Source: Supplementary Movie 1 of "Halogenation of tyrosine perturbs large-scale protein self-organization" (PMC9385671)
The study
The authors use genetic code expansion to put halogenated tyrosines at one position (Tyr222) of FtsZ, a bacterial filament-forming cell-division protein that hydrolyses GTP, and test what this modification does to the protein alone and to its collective assembly.

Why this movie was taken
It compares purified proteins in a cell-free system. Each is FtsZ fused to yellow fluorescent protein and a membrane-targeting sequence (FtsZ-YFP-mts), placed over a flat supported lipid bilayer (DOPC:DOPG 70:30) at 0.5 µM with 4 mM GTP, which starts polymerization, and 1 mM Mg2+. Imaging is by TIRF microscopy, so green shows FtsZ at or very near the membrane. Seven panels, left to right: Y (unmodified wild type), ClY (3-chloro), BrY (3-bromo), Br2Y (3,5-dibromo), I2Y (3,5-diiodo), Cl2Y (3,5-dichloro) and IY (3-iodo). One frame every 3 s, printed clock 0 to 14.95 min; whether zero is the same moment after GTP addition in every panel is not stated for this movie. Scale bars 3 µm.

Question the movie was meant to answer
What patterns does each FtsZ version form on the membrane, and how do they change over time?

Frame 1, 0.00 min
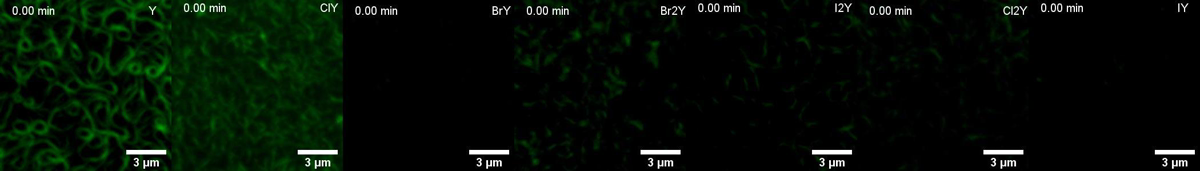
The system is FtsZ, a bacterial tubulin relative, rebuilt with few parts: protein, GTP, Mg2+ and a lipid bilayer. GTP-bound FtsZ joins head to tail into filaments, and the nucleotide is hydrolysed where two subunits meet. In other work, continual gain of subunits at one end and loss at the other makes filaments treadmill. In cells FtsA and ZipA tether them to the membrane; here the fused targeting sequence does that job, and YFP reports FtsZ held there. Halogens at Tyr222 test how a small change in a subunit's bulk and electronics alters polymer growth, turnover and higher-order organization.

At clock zero the versions already differ. Wild-type FtsZ has assembled into curved bundles, many closing into rings about 1 µm across, with bare membrane between them. ClY covers its membrane in a dense, diffuse mesh without clear rings. Br2Y forms short, scattered filaments or small clumps, while I2Y and Cl2Y form fainter, sparse, short filaments. BrY and IY show almost no membrane-bound polymer, either because they assemble slowly or poorly or because they were caught earlier after GTP addition. One frame cannot separate these possibilities, nor show whether the wild-type rings are treadmilling.

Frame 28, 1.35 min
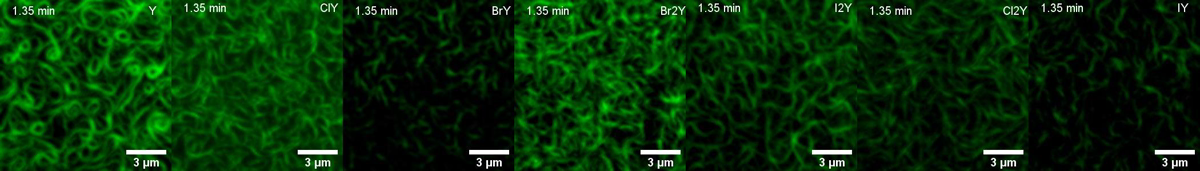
All seven FtsZ versions are recruiting polymer to the bilayer, as subunits from solution join filaments that their many targeting sequences hold down together. Br2Y gains fastest: its scattered pieces become a crowded mesh by about 0.7 min, then some strands thicken, probably because neighbouring filaments align or bundle. I2Y filaments visibly lengthen and meet in an open network, while Cl2Y fills in as a finer, denser mesh.

BrY and IY now carry short, separate filaments, so neither halogen abolishes assembly. Their lag could still reflect slower nucleation or growth, or an earlier start of imaging after GTP addition. ClY's signal roughly doubles as its haze resolves into distinct strands.

Wild-type FtsZ thickens its bundles, winds up a new spiral swirl near one edge and keeps several rings in place. Those rings are stationary but not static: brighter stretches travel clockwise around the clearest ring at about 20 nm/s. That fits treadmilling, and the same construct circulates at 20 ± 6 nm/s in other work (PMC7986231), although exchange of single subunits is not seen here. So far, none of the halogenated versions has built a comparable field of closed rings.

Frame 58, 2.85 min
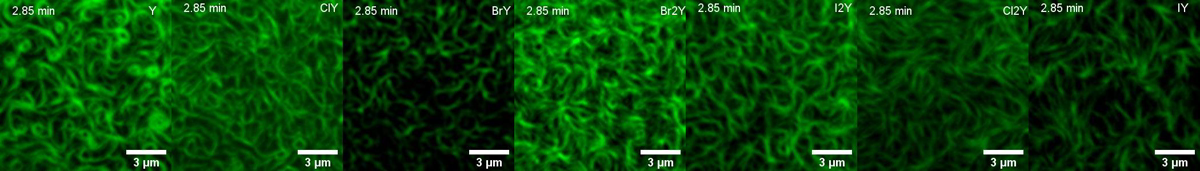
The FtsZ versions are moving from recruiting polymer to organizing it, and they do so differently. Cl2Y filaments increasingly run side by side, forming parallel, swirling sheaves by about 2.35 min. Crowding on a flat membrane could align them, as could lateral attraction between filaments. Br2Y thickens further and fills much of its remaining bare membrane; its strands converge on bright nodes, several lasting 30 s or more, which suggests bundling and slow rearrangement there. I2Y mainly thickens an already connected network.

IY and BrY, similar at 1.35 min, now diverge: IY filaments lengthen and gather into loose bundles, whereas BrY gains more short, curved, mostly separate filaments. Iodine therefore does not prevent extensive assembly, though unequal start times could still contribute. ClY resolves into longer, interwoven curved strands.

Wild-type FtsZ keeps a few rings in place while others blur, fill in or lose their outline among the bundles. Ring-shaped order is thus partly stable and partly remodelled. In the lasting ones polymer keeps circulating clockwise at about 20 nm/s even as their centres fill, so filling in does not mean the vortex has stopped.

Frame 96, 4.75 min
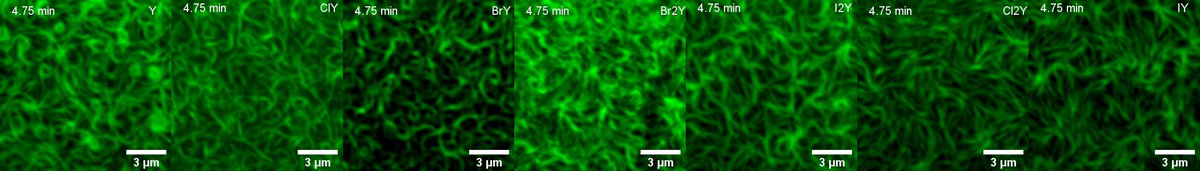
BrY FtsZ is now building curvature as well as mass. Its filaments lengthen and thicken into hooks, waves and loops. One short hook closes into a small ring at about 3.15 min and is lost again by 3.8 min, while an open arc extends at its upper end, curls inward by 3.8 min, and keeps a hooked or spiral form to 4.75 min. Growth along an intrinsically curved filament, or sliding of a treadmilling one, could produce this. BrY can therefore bend to ring scale, but few loops close and this one does not last.

IY takes another route: its filaments fill much of the remaining bare membrane as splayed, gently curved bundles, increasingly resembling Cl2Y's sheaves. That similarity suggests stronger alignment or straighter polymers than in BrY. ClY keeps resolving into tightly curved strands with some small loops.

Br2Y stays crowded, though a few darker gaps persist beside its bright bundles, perhaps where bundling draws polymer together. I2Y's network changes little. Wild-type rings become harder to distinguish within the dense mesh, while several bright, compact swirls hold their positions with polymer still circulating clockwise at 20 to 25 nm/s.

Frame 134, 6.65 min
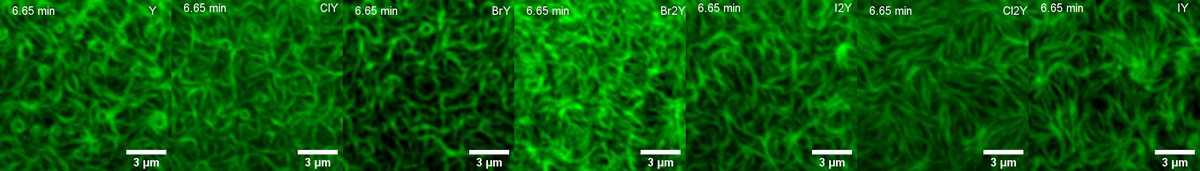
Wild-type FtsZ is re-sorting its dense mesh into rings. A tall oval loop near the lower left tightens between about 5.8 and 6.65 min into a compact ring roughly 1 µm across. The swirl at the right edge, filled since about 2.35 min, opens into a hollow ring by 6.0 min; polymer circulates clockwise in it at about 20 nm/s throughout, so its centre empties without the vortex stopping. Nearby, a nearly straight bundle gains a hook by 5.5 to 5.7 min, curls further, then partly unwinds by 6.65 min. Such reversible remodelling probably comes from filaments treadmilling along curved paths, although subunit exchange is not measured.

BrY now closes a longer-lived ring near the top, formed by about 5.2 min and still in place at 6.65 min, and it too circulates clockwise, at roughly 15 nm/s. ClY also carries small loops. These monohalogenated versions therefore retain ring-forming curvature. IY does not follow them: its bundles gather into a dense, fan-like swirl, leaving darker gaps elsewhere. Cl2Y extends its parallel sheaves, probably through continued lateral alignment. I2Y's network and Br2Y's crowded mesh change little in overall organization.

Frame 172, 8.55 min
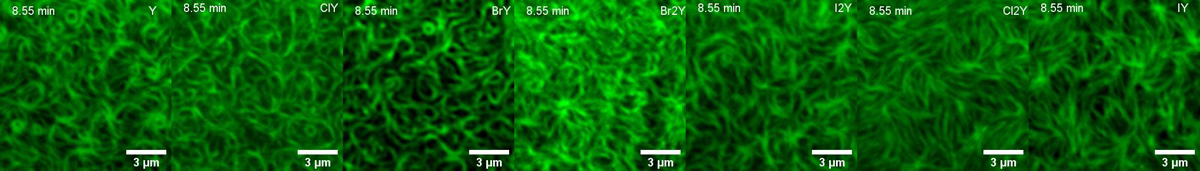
The FtsZ versions have mostly settled into their own architectures, and the changes now happen within them. BrY keeps its closed ring in place for the whole interval, and a wider loop below it becomes a clearer, spiral-like curl by about 8.25 min. Its filaments probably lengthen along their intrinsic curvature, while open membrane lets them curl. ClY shows more long arcs and at least one small ring by 8.55 min.

Cl2Y preserves an arch where its sheaf turns sharply, though strands within it shift. Neighbouring filaments probably constrain one another's direction even as polymer rearranges; alternating sharpness here is probably focus.

IY's dense fan loosens into splayed bundles that still converge on the same place, so the crowding was temporary but the layout was not. I2Y's bright junction fades to its earlier level while neighbouring strands form nested arcs. In Br2Y the star-like node that has stood in one place since about 2.6 min brightens again, as darker gaps persist or widen nearby, consistent with lasting bundling there.

Wild-type FtsZ keeps compact rings in place, with centres that fill and reopen. Polymer travels clockwise around two of them at about 15 to 25 nm/s, so these rings persist as circulating structures.

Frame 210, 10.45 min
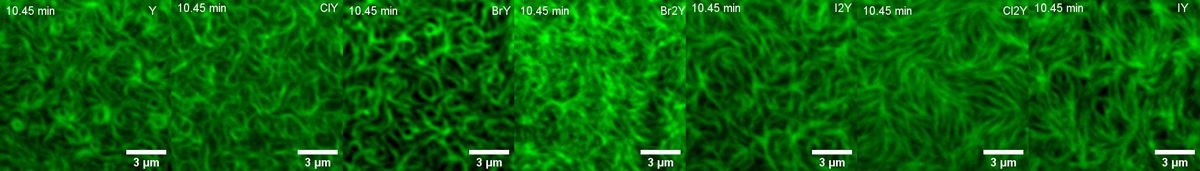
The FtsZ versions keep their architectures while polymer is rearranged inside them. Cl2Y shows this best: its turning sheaf and the bright junction beneath it hold position for nearly two minutes, although individual strands around them shift and change neighbours. The sheets resemble a liquid crystal, in which crowded filaments align locally but must bend or meet at defects; dense FtsZ-YFP-mts forms such a nematic layer in other work (PMC5979038). The pocket beside the junction looks fuller by the end, but blur makes this uncertain.

BrY continues to curl. Its upper ring opens and re-forms in place, while further small loops appear by 9.8 to 10.15 min, so loop formation continues, with individual loops still able to change.

Br2Y's star-like node, in place for about seven minutes, fades after about 9.5 min and gives way to a looser swirl, so even a long-lived junction can dissolve. ClY keeps its texture but replaces its strands fastest of all versions. I2Y retains nested arcs and IY its splayed bundles, both rearranging slowly. Wild-type FtsZ keeps at least two compact rings throughout, with polymer circulating clockwise at about 20 nm/s. Treadmilling would explain this directed motion, but exchange of subunits is not measured.

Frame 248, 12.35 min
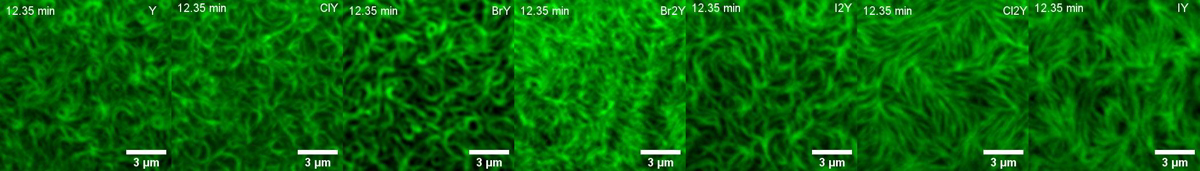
Wild-type FtsZ shows how long individual rings can last. The two compact rings on the right stay at the same sites for the whole interval: the lower one narrows and dims after about 11.4 min but remains a closed ring at 12.35 min, and the one above it keeps its hollow centre. Polymer still circulates clockwise in both, at roughly 15 to 20 nm/s, so the narrowing is remodelling of a working vortex, not its loss. The lower-left ring does fill, reopening only slightly around 11.9 to 12.05 min, while a hollow ring appears just beside it by about 12.2 min and another becomes clear near the upper edge from about 11.5 min. Loss and gain therefore run side by side.

BrY forms small rings too: a wider loop near the right edge gives way to a small curl by 12.05 min, a ring appears below it, and the upper ring stays in place. A large central loop loses its outline meanwhile, probably as filaments lengthen or slide along their curvature.

Br2Y's long curved strand breaks up, while a small ring-like swirl persists around a dark gap, so even this crowded mesh permits local curling. Cl2Y keeps its turning sheaf, IY its splayed fans and I2Y its nested arcs.

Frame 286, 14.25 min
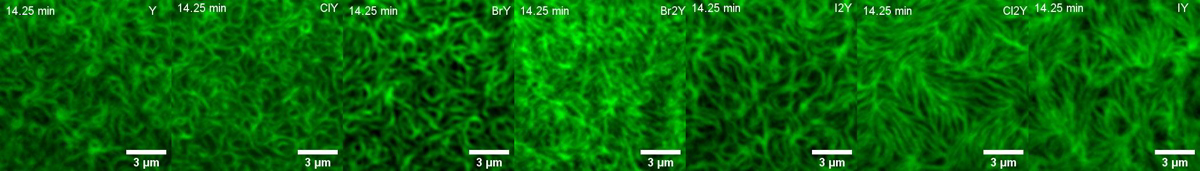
Cl2Y FtsZ is remodelling the core of its turning sheaf without losing the turn. The dark pocket under the arch is open until about 13.0 min, narrows as strands enter it by 13.3 min, and is largely filled by 14.25 min, leaving a bright knot at the bend. The junction above it holds throughout. Filaments probably slid or grew into the defect, while their aligned neighbours kept the overall direction of bending.

Wild-type FtsZ keeps its long-lived rings and adds to them. The two rings on the right hold their sites, the upper one with clockwise motion still detectable, and a smaller ring forms beside it by about 13.2 min. The ring near the upper edge and the hollow one at the lower left are clear around 13.0 to 13.3 min, then lose definition. This continued activity suggests that GTP is not yet limiting.

BrY's lower ring opens into a hook by about 13.3 min, while a round loop is again visible from about 13.5 min where its central loop had lost its outline, so loops come and go at the same places. Br2Y's small swirl persists with changing sharpness. I2Y keeps its bright junction and arcs and IY its splayed fans. ClY's texture looks unchanged, yet its individual strands are replaced within tens of seconds.

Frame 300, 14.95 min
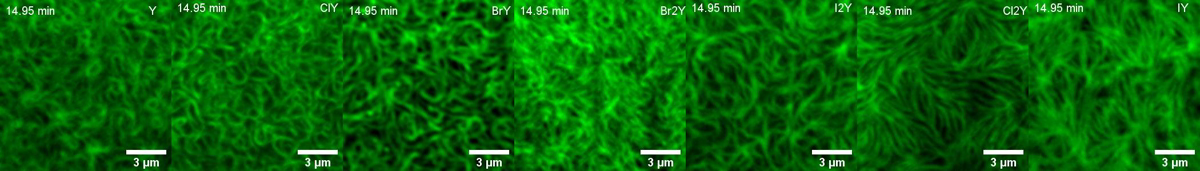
The FtsZ versions end the movie in the architectures they had already established, with polymer still rearranging and no general disassembly. Cl2Y changes most: its signal falls by about a quarter between 14.4 and 14.95 min, while the bright junction and converging filament flanks hold their places. Strands and gaps dim by similar amounts, so loss of a diffuse haze, through focus or less out-of-plane protein, explains this better than filaments leaving the membrane. Alignment survives without loss of the turn.

Wild-type FtsZ still carries compact rings, including the two on the right, which are fainter than before but recognizable at 14.95 min. BrY keeps its upper and central loops to at least 14.85 min, while the curls on its left lose definition. ClY retains tightly curved strands, I2Y its branching network and IY its splayed fans. Br2Y remains crowded, with one small swirl still in place.

Across the movie, Tyr222 substitutions allow assembly but shift its balance among curling, networking and parallel alignment. Probably they alter filament curvature or lateral contacts. The clockwise circulation seen earlier in wild-type rings fits treadmilling; the patterns do not measure GTP hydrolysis or exchange of subunits.

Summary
FtsZ binds GTP, joins into filaments and hydrolyses GTP at subunit contacts; its fused targeting sequence holds filaments on the bilayer, where YFP reports them. At 0 min wild-type FtsZ already forms curved bundles and rings about 1 µm across, ClY a diffuse mesh, Br2Y, I2Y and Cl2Y short pieces, and BrY and IY almost nothing. By 2.85 min every version has assembled and the architectures diverge. Br2Y crowds the membrane, I2Y forms a network, Cl2Y begins aligning, IY gathers loose bundles and BrY makes short curved filaments. BrY then curls, closing a brief ring at 3.15 min and a lasting one by 5.2 min. Many wild-type rings blur into a dense mesh, but two vortices keep their sites almost throughout, filling, reopening and narrowing. Polymer runs clockwise around wild-type rings at about 20 nm/s, as in treadmilling vortices of the same construct (PMC7986231, PMC5979038); exchange of subunits was not measured. Polymer persists to 14.95 min without general disassembly.

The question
Wild type forms rings and swirls, most numerous at 0 min, within a mesh that later hides all but a few. ClY resolves from haze into curved, interwoven strands with small loops and replaces them fastest. BrY goes from almost empty membrane to separate curls and rings (8.55 min). Br2Y makes a crowded mesh with nodes, one lasting about seven minutes, I2Y a branching network, Cl2Y turning parallel sheaves (12.35, 14.95 min), and IY splayed bundles. The movie answers clearly which patterns appear in these fields and how they develop, but only partly how halogenation changes assembly. Unstated start times and display scaling undermine comparisons of rate and density. One field per version shows no variability, and the companion mixture movie reuses the wild-type and Cl2Y fields.

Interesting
Circulation goes with curvature. Ring-like structures with a consistent direction are mostly clockwise in wild type (52 of 66) and ClY (26 of 34), whereas Cl2Y shows no bias (15 of 30). One clear BrY ring also turns clockwise, at about 10 to 16 nm/s. Confidence is high for wild type, moderate for ClY, low for a slower BrY. GTPase assays and more isolated rings would test it.

IY comes to resemble Cl2Y more than its fellow monohalogenated ClY and BrY, and its layout is among the most persistent: filament directions correlate 0.74 after 3 min in IY, 0.77 in I2Y and 0.73 in Cl2Y, against 0.45 in wild type and 0.29 in ClY. Halogen number alone therefore may not set curvature or turnover; bulk or phenol ionization at Tyr222 could contribute. Confidence is moderate for the resemblance, low for the cause. Replicates at matched density, filament curvature by cryo-EM and a pH series would test it.

Cl2Y keeps its bend and junction for minutes while strands around them shift and the pocket beneath fills, like a liquid-crystal defect outlasting its filaments. The unmodified construct forms a nematic layer at about three times the density needed for rings (PMC5979038), so crowding could favour sheaves over curling. Confidence is moderate for persistence, low for density as the cause. Protein titration with matched start times, photobleaching and single-molecule tracking would test it.

